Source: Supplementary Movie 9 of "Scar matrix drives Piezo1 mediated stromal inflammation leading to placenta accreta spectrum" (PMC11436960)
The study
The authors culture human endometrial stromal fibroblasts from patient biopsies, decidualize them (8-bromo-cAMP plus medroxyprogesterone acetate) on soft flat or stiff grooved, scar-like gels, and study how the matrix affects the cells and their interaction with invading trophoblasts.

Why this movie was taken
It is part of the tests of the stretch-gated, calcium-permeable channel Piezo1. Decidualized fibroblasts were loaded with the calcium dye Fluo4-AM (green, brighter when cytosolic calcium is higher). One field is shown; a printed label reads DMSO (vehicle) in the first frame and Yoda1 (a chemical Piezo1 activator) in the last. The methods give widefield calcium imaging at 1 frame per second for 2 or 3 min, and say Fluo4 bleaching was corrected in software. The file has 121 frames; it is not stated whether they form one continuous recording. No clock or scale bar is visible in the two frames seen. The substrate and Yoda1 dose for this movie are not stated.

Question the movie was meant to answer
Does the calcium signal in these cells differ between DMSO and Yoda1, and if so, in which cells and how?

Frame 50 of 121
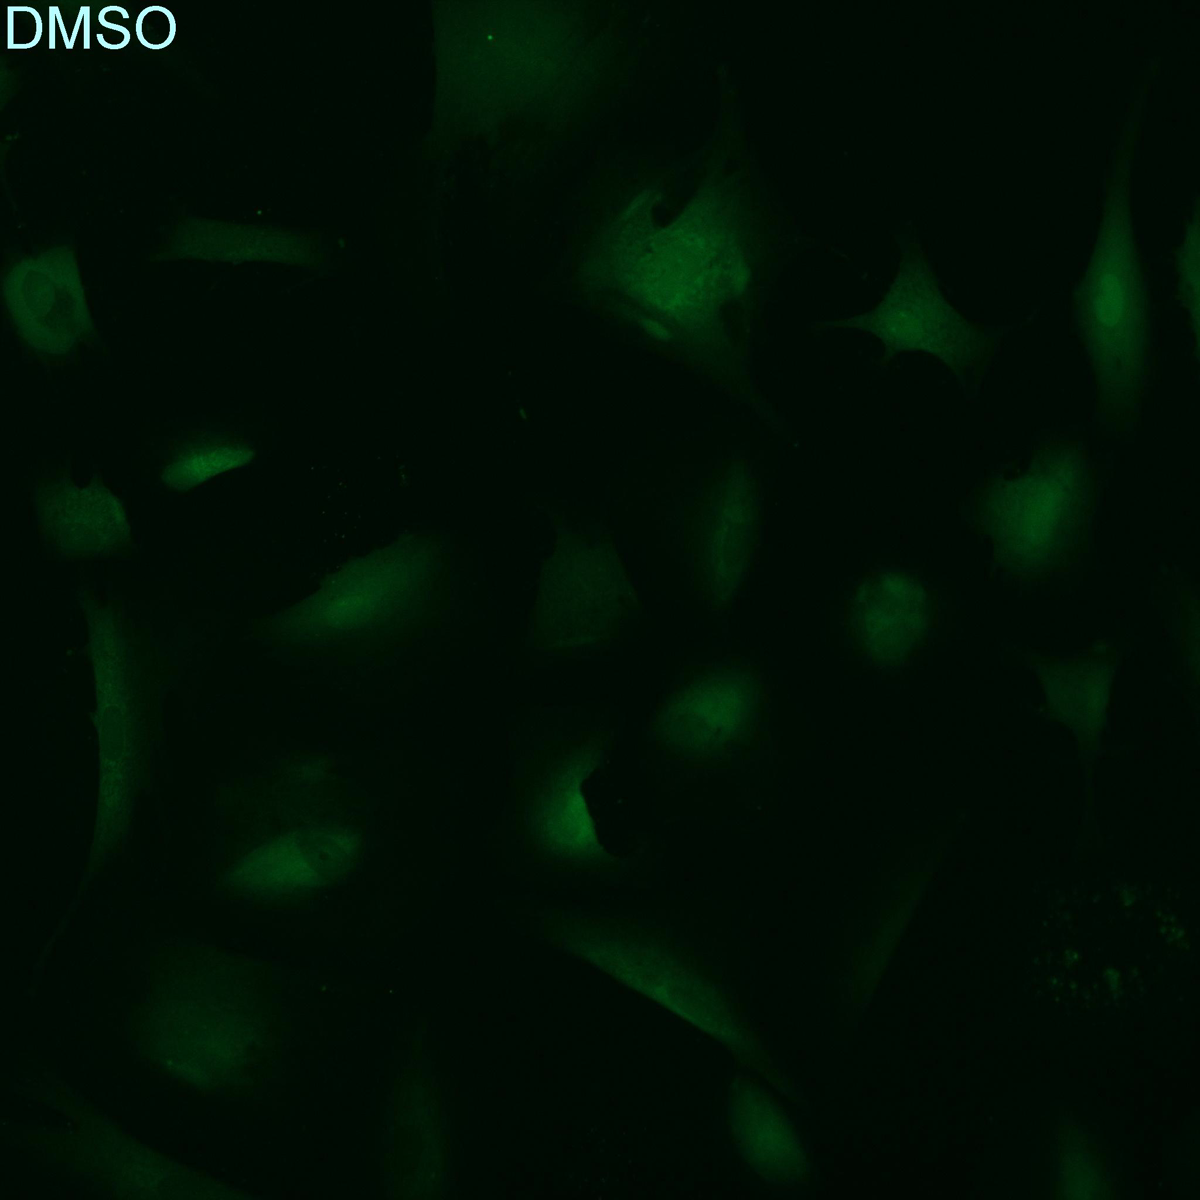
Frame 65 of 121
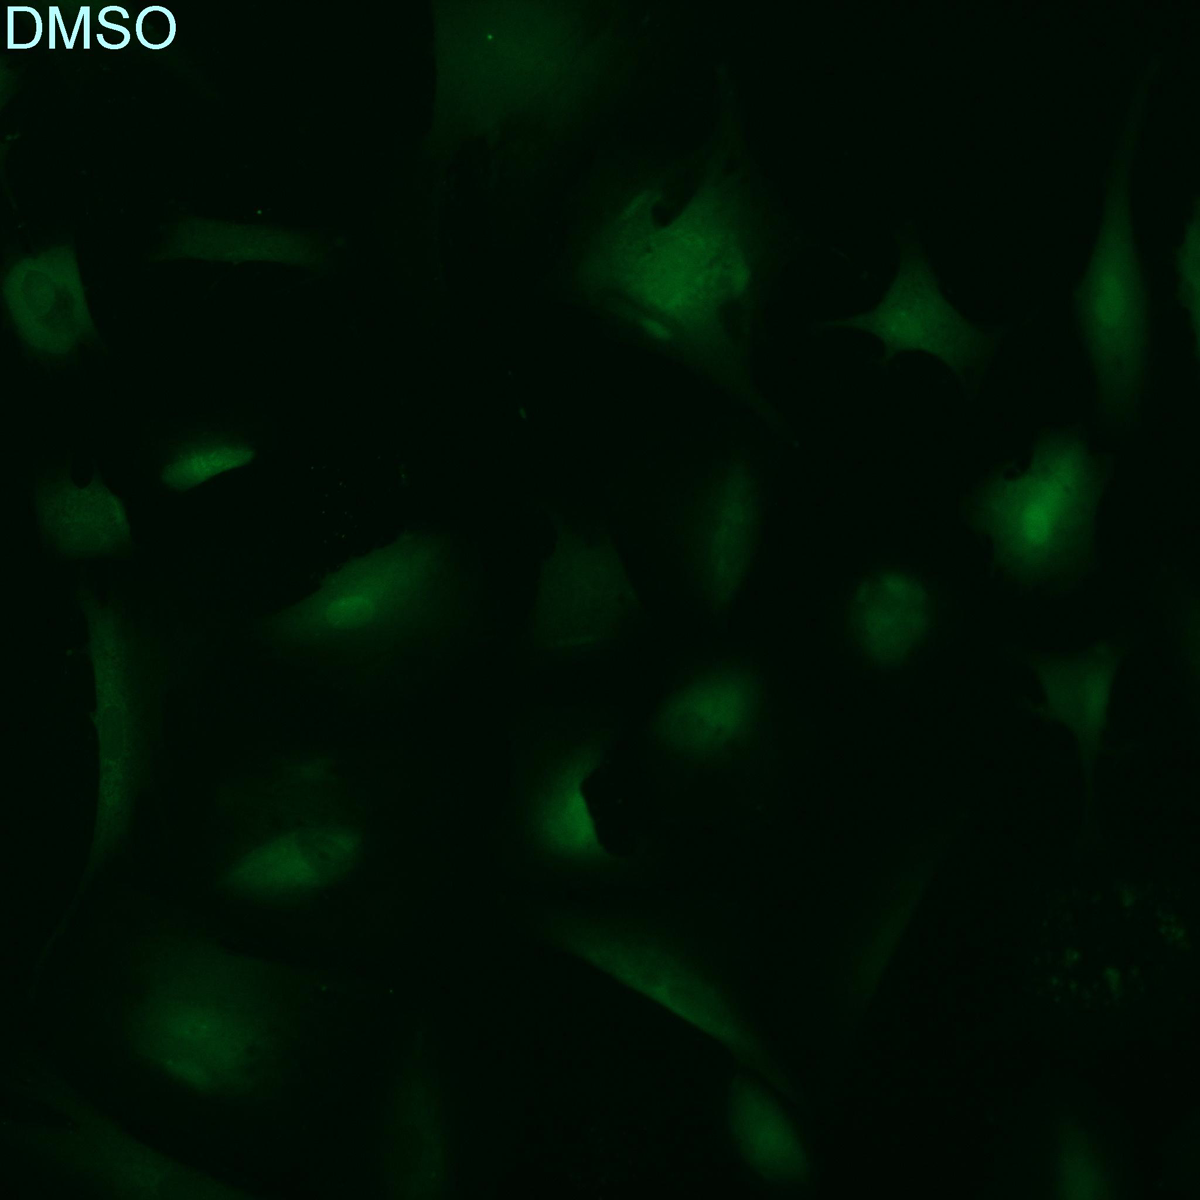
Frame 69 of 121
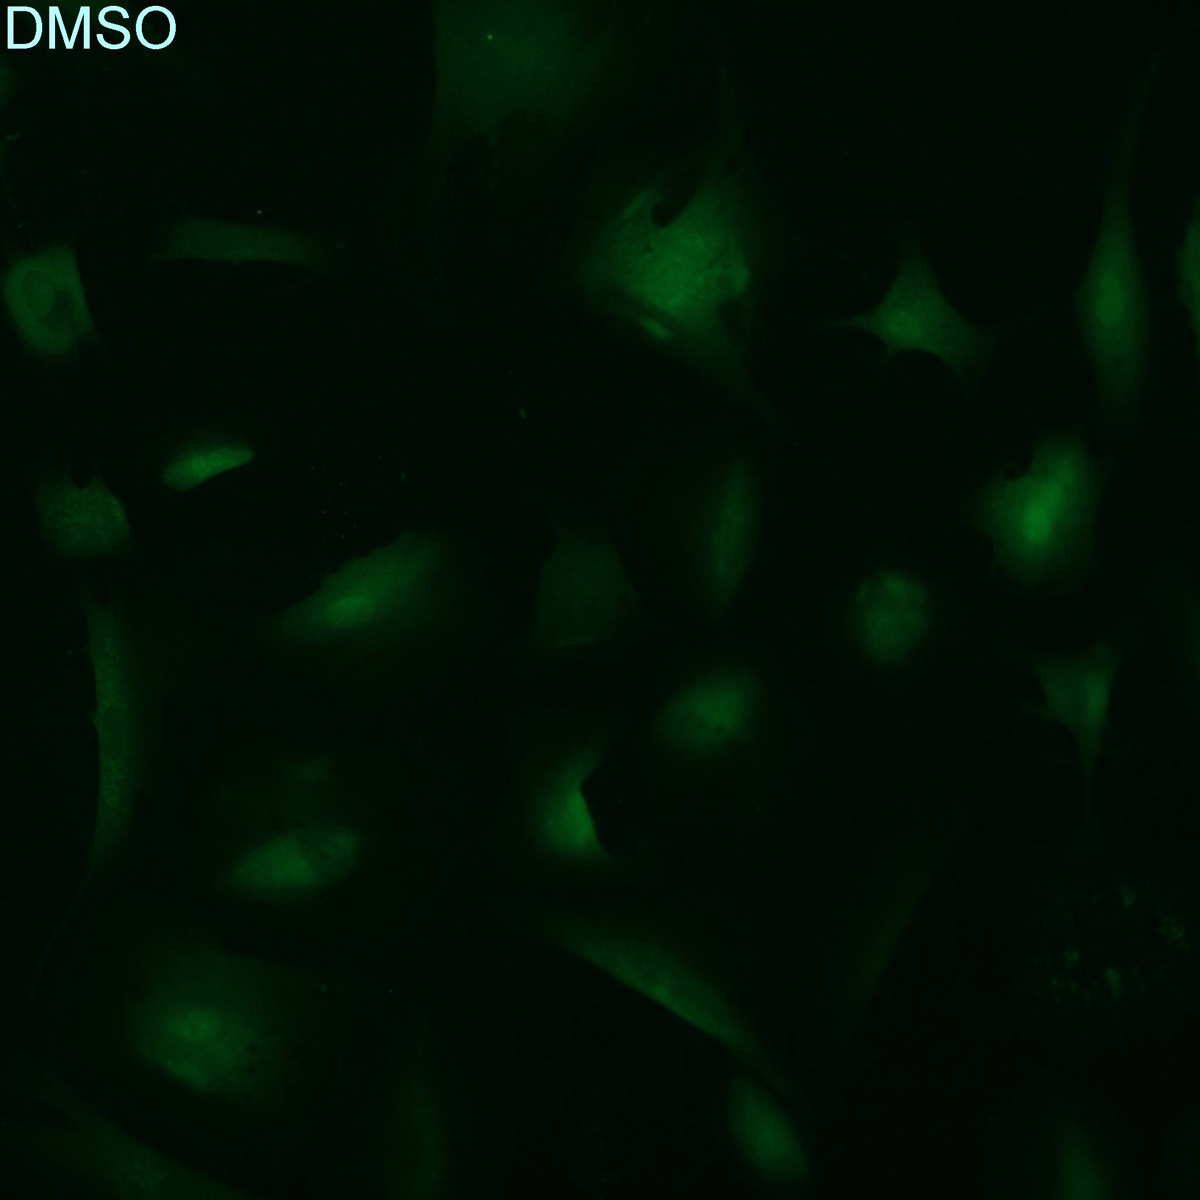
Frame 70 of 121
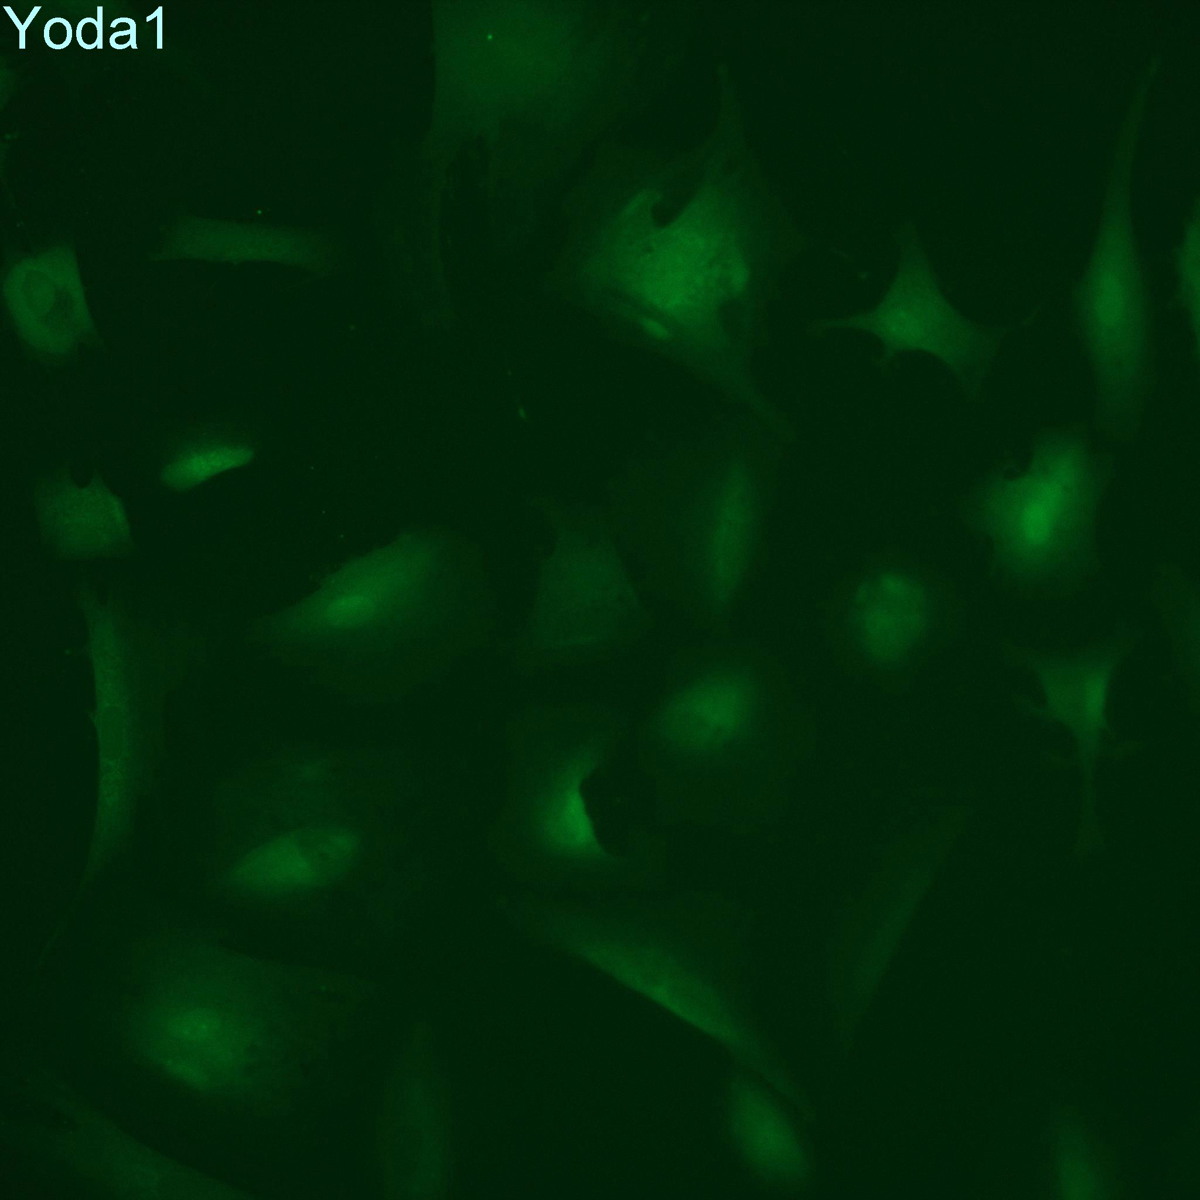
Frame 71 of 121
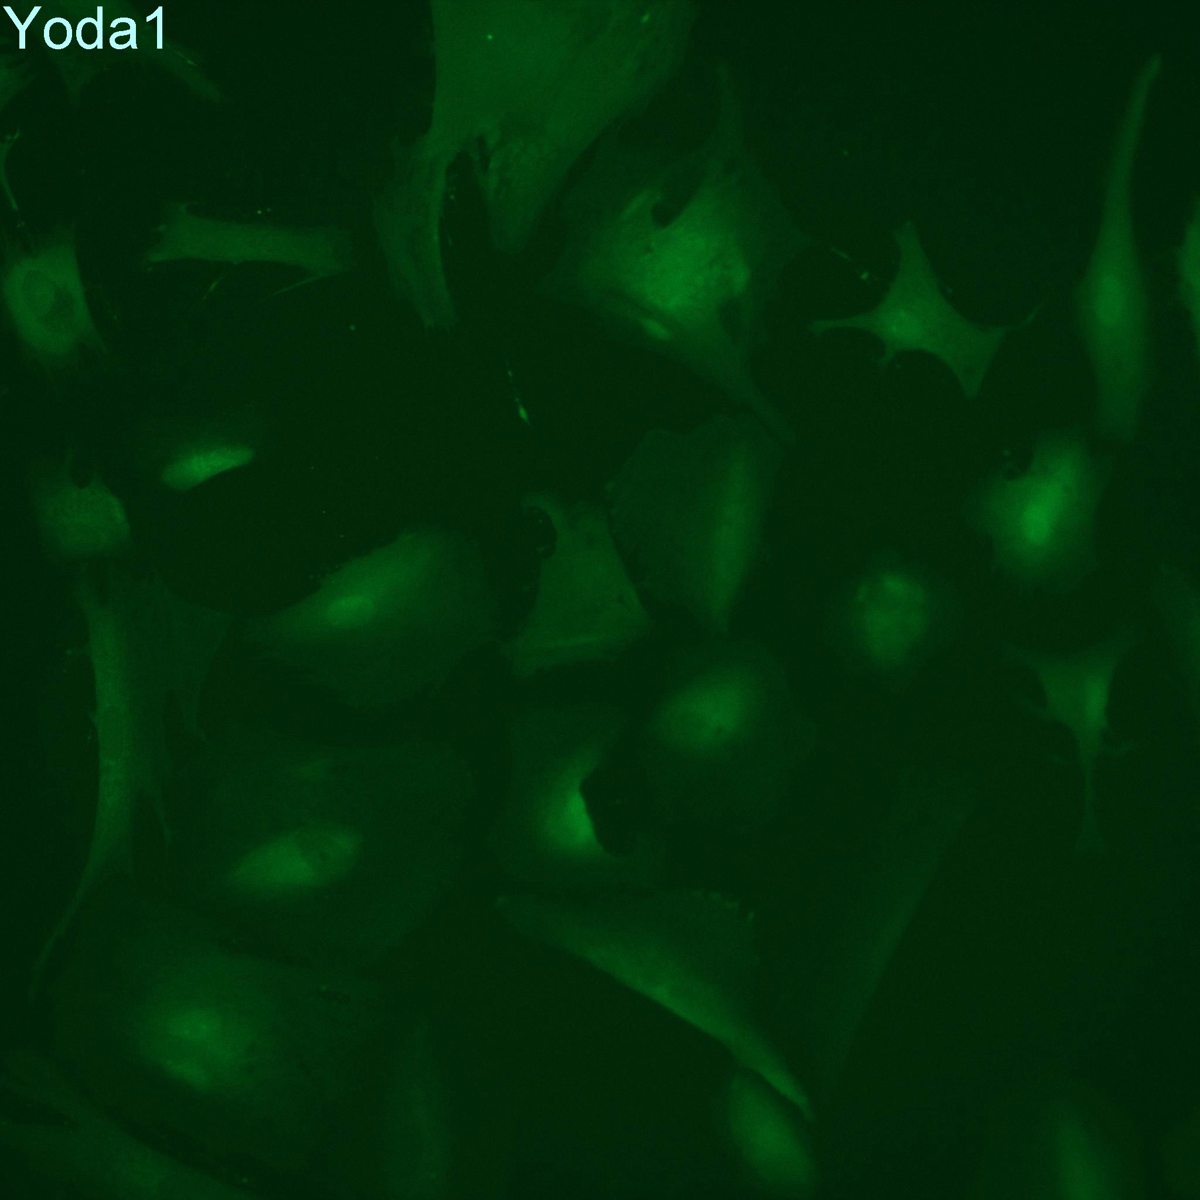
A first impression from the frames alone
Cells already raised under vehicle gain least from Yoda1, while a cell that had risen and recovered responds well. The frames show four cells above their earlier signal at the end of DMSO. These four have the smallest Yoda1 gains. The broad cell above the round one stays nearly level to frame 79, makes a small late crest near frame 99 and returns to its pre-Yoda1 level. The tall spindle cell rose, recovered before the label change, and then roughly doubles. Inference: standing calcium, rather than past activity, limits the response. Possible routes are calcium-dependent inhibition of entry, depleted stores, or the same pathway already being open. Another possibility is that each vehicle transient was decaying underneath the Yoda1 rise and masked it. Dye saturation is less attractive as the only cause, because other cells reach a much brighter absolute signal, although dye loading differs between cells.

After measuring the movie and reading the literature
Cells already high in calcium gain less
Four womb-lining cells of 23 whose calcium signal had already risen before the drug Yoda1 gained little more from it, but they ended within the same range above their own resting level as their neighbours, so the movie does not show that their response was impaired.

No repeat field, calibration or blocker is available, so the mechanism is untested; what follows concerns 23 cells in one field.

Yoda1 opens Piezo1. Four of these decidual fibroblasts began to raise their calcium signal while still in vehicle. The first reader saw that they gained least and proposed that standing calcium limits the response.

The main pattern is real. Background leaps at frame 70, but this is an added pedestal: once subtracted, cell signals run through the label change with slope 0.985. The four cells stood 1.6-2.6 times above their own minimum; the other 19 had median 1.05. Yoda1 multiplied the four by 1.3-2.1 (median 1.6) against a median of 3.0, and their absolute gains were lower, 25 against 69. Two details fail. The small triangle is seventh, not among the four smallest, and the broad cell ends somewhat above its starting point.

The inference of a limited response is weaker. Dividing by a raised baseline must shrink the ratio. Against their own quiet level, all four raised cells lie mid-range, each above 10-13 of the 19 others: median peak 3.35 against 3.15, plateau 3.14 against 3.14. An ordinary end level predicts their folds (P=0.42). But four cells would reliably reveal only a shortfall of about 40% or more; a 20-30% impairment could be missed.

Is the rise replaced or added to? With the four cells, a persisting rise plus a normal increment is rejected (P=0.002). With a fifth, mildly raised cell included it is not (P=0.12), and a rise decaying slowly beneath a normal increment fits fairly. So I claim no firm non-additivity. Events here fell by half in 5-22 frames, so an event could subside beneath the Yoda1 rise. That suits the two cells past their crests better than the two still climbing, where a shared ceiling is as plausible. One of four, the broad cell, rises late, which favours impairment. Dye saturation is unlikely because other cells reach far higher signals. The fifth cell gained 4.3-fold, and absolute gain over all cells is only weakly tied to elevation (p=0.12), so elevation alone is no reliable brake.

The paper plots only the mean and spread of 20 cells. Its timing matches frames 27-121, implying a baseline taken before these rises. Supplementary Fig. 5 shows single-cell traces but none with Yoda1. Dependence of calcium responses on prior cell state is known for ATP (PMC5199124). What remains is a four-cell caution about baselines. Yoda1 added at chosen phases, with a ratiometric dye and Piezo1 knockdown, would decide.

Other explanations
1. Vehicle event decaying under the Yoda1 rise (compatible with the best reading; about 40% as main cause). For: events in 4 cells of this file fell by half in 5, 7, 9 and 22 frames; Movie 11 events last about 8-35 frames; 2 of 4 raised cells were past their crest. Against: 2 of 4 (triangle, lower broad) were still climbing, +2.2 and +4.0% per frame. Untested: the course each event would have taken without Yoda1.
2. Shared ceiling or same pathway already open (about 30%). For: similar end level in 4 of 4. Against: no blocker or knockdown here; simple addition not excluded with 5 cells.
3. Active impairment by standing calcium (inhibition of entry, depleted stores) (about 15%). For: absolute gains low (p=0.016); the broad cell, 1 of 4, lags (t50 frame 85 against 73-80 in unraised cells). Against: no lower end level, though only shortfalls of about 40% or more would be seen reliably; 3 of 4 rise as early as the rest (t50 75 against median 77).
4. Dye saturation (about 10%). For: no calibration; fold falls with brightness among the 19 unraised cells (rho -0.67, p=0.002). Against: raised cells peak at 57-90, others reach 170 and 6-7x rest; absolute gain is unrelated to starting signal (rho 0.04).
5. Display, focus or splice artefact (about 5%). For: pedestal; thin cell margins appear around frames 70-73. Against: slope 0.985; no clipping in the four.
6. Chance: 4 cells, and fold and elevation share a denominator, so p=0.0016 overstates the biology.

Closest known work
Nearest opened: PMC5199124 (passages): single-cell calcium responses to ATP are heterogeneous and depend on pre-existing cell state, with basal level recorded as a feature; calibrated. Same general question; different agonist and cells. PMC8998223 (passages): Yoda1 in human endometrial stem cells gives a two-component rise, the later one store-operated; ionomycin raises calcium further. Same tissue and agonist; no test of prior calcium in the passages read. PMC6873183 (passages): Yoda1 calcium entry in cardiac fibroblasts depends on Piezo1; no such test in the passages read. PMC10952572, PMC7948745, PMC9861983: search results only. That F/F0 shrinks when F0 is raised is standard knowledge. Ten searches gave no paper relating Yoda1 gain to the phase of a spontaneous event. Left as new: only this 4-cell example with Yoda1 in decidual fibroblasts.

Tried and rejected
Rejected: gain change at the splice (slope 0.985); clipping as cause (2 cells, neither raised); frame averaging (no positive temporal noise correlation, -0.02 to -0.10); small-ROI bias (larger patches give peak/rest 3.29-4.49 in the four); same fold on top of the raised level (P<=0.0001 in every window and threshold).
Weakened, not rejected: large impairment as a lower end level (power only for about 40% or more); simple addition (rejected with 3 or 4 cells, not with 5).
Measurements against or weakening the finding: absolute gain against starting signal over 23 cells rho 0.04, p=0.84; absolute gain against elevation rho -0.33, p=0.12; fold against elevation rho -0.47, p=0.02. A fifth, mildly raised and climbing spindle (730,530; 1.43x) gained 4.3-fold, 82 units; including it the peak fold contrast drops to p=0.03 and absolute to p=0.08, and one window loses significance (frames 79-82, p=0.07).
A check opened an unrelated paper by mistaken id; unused.

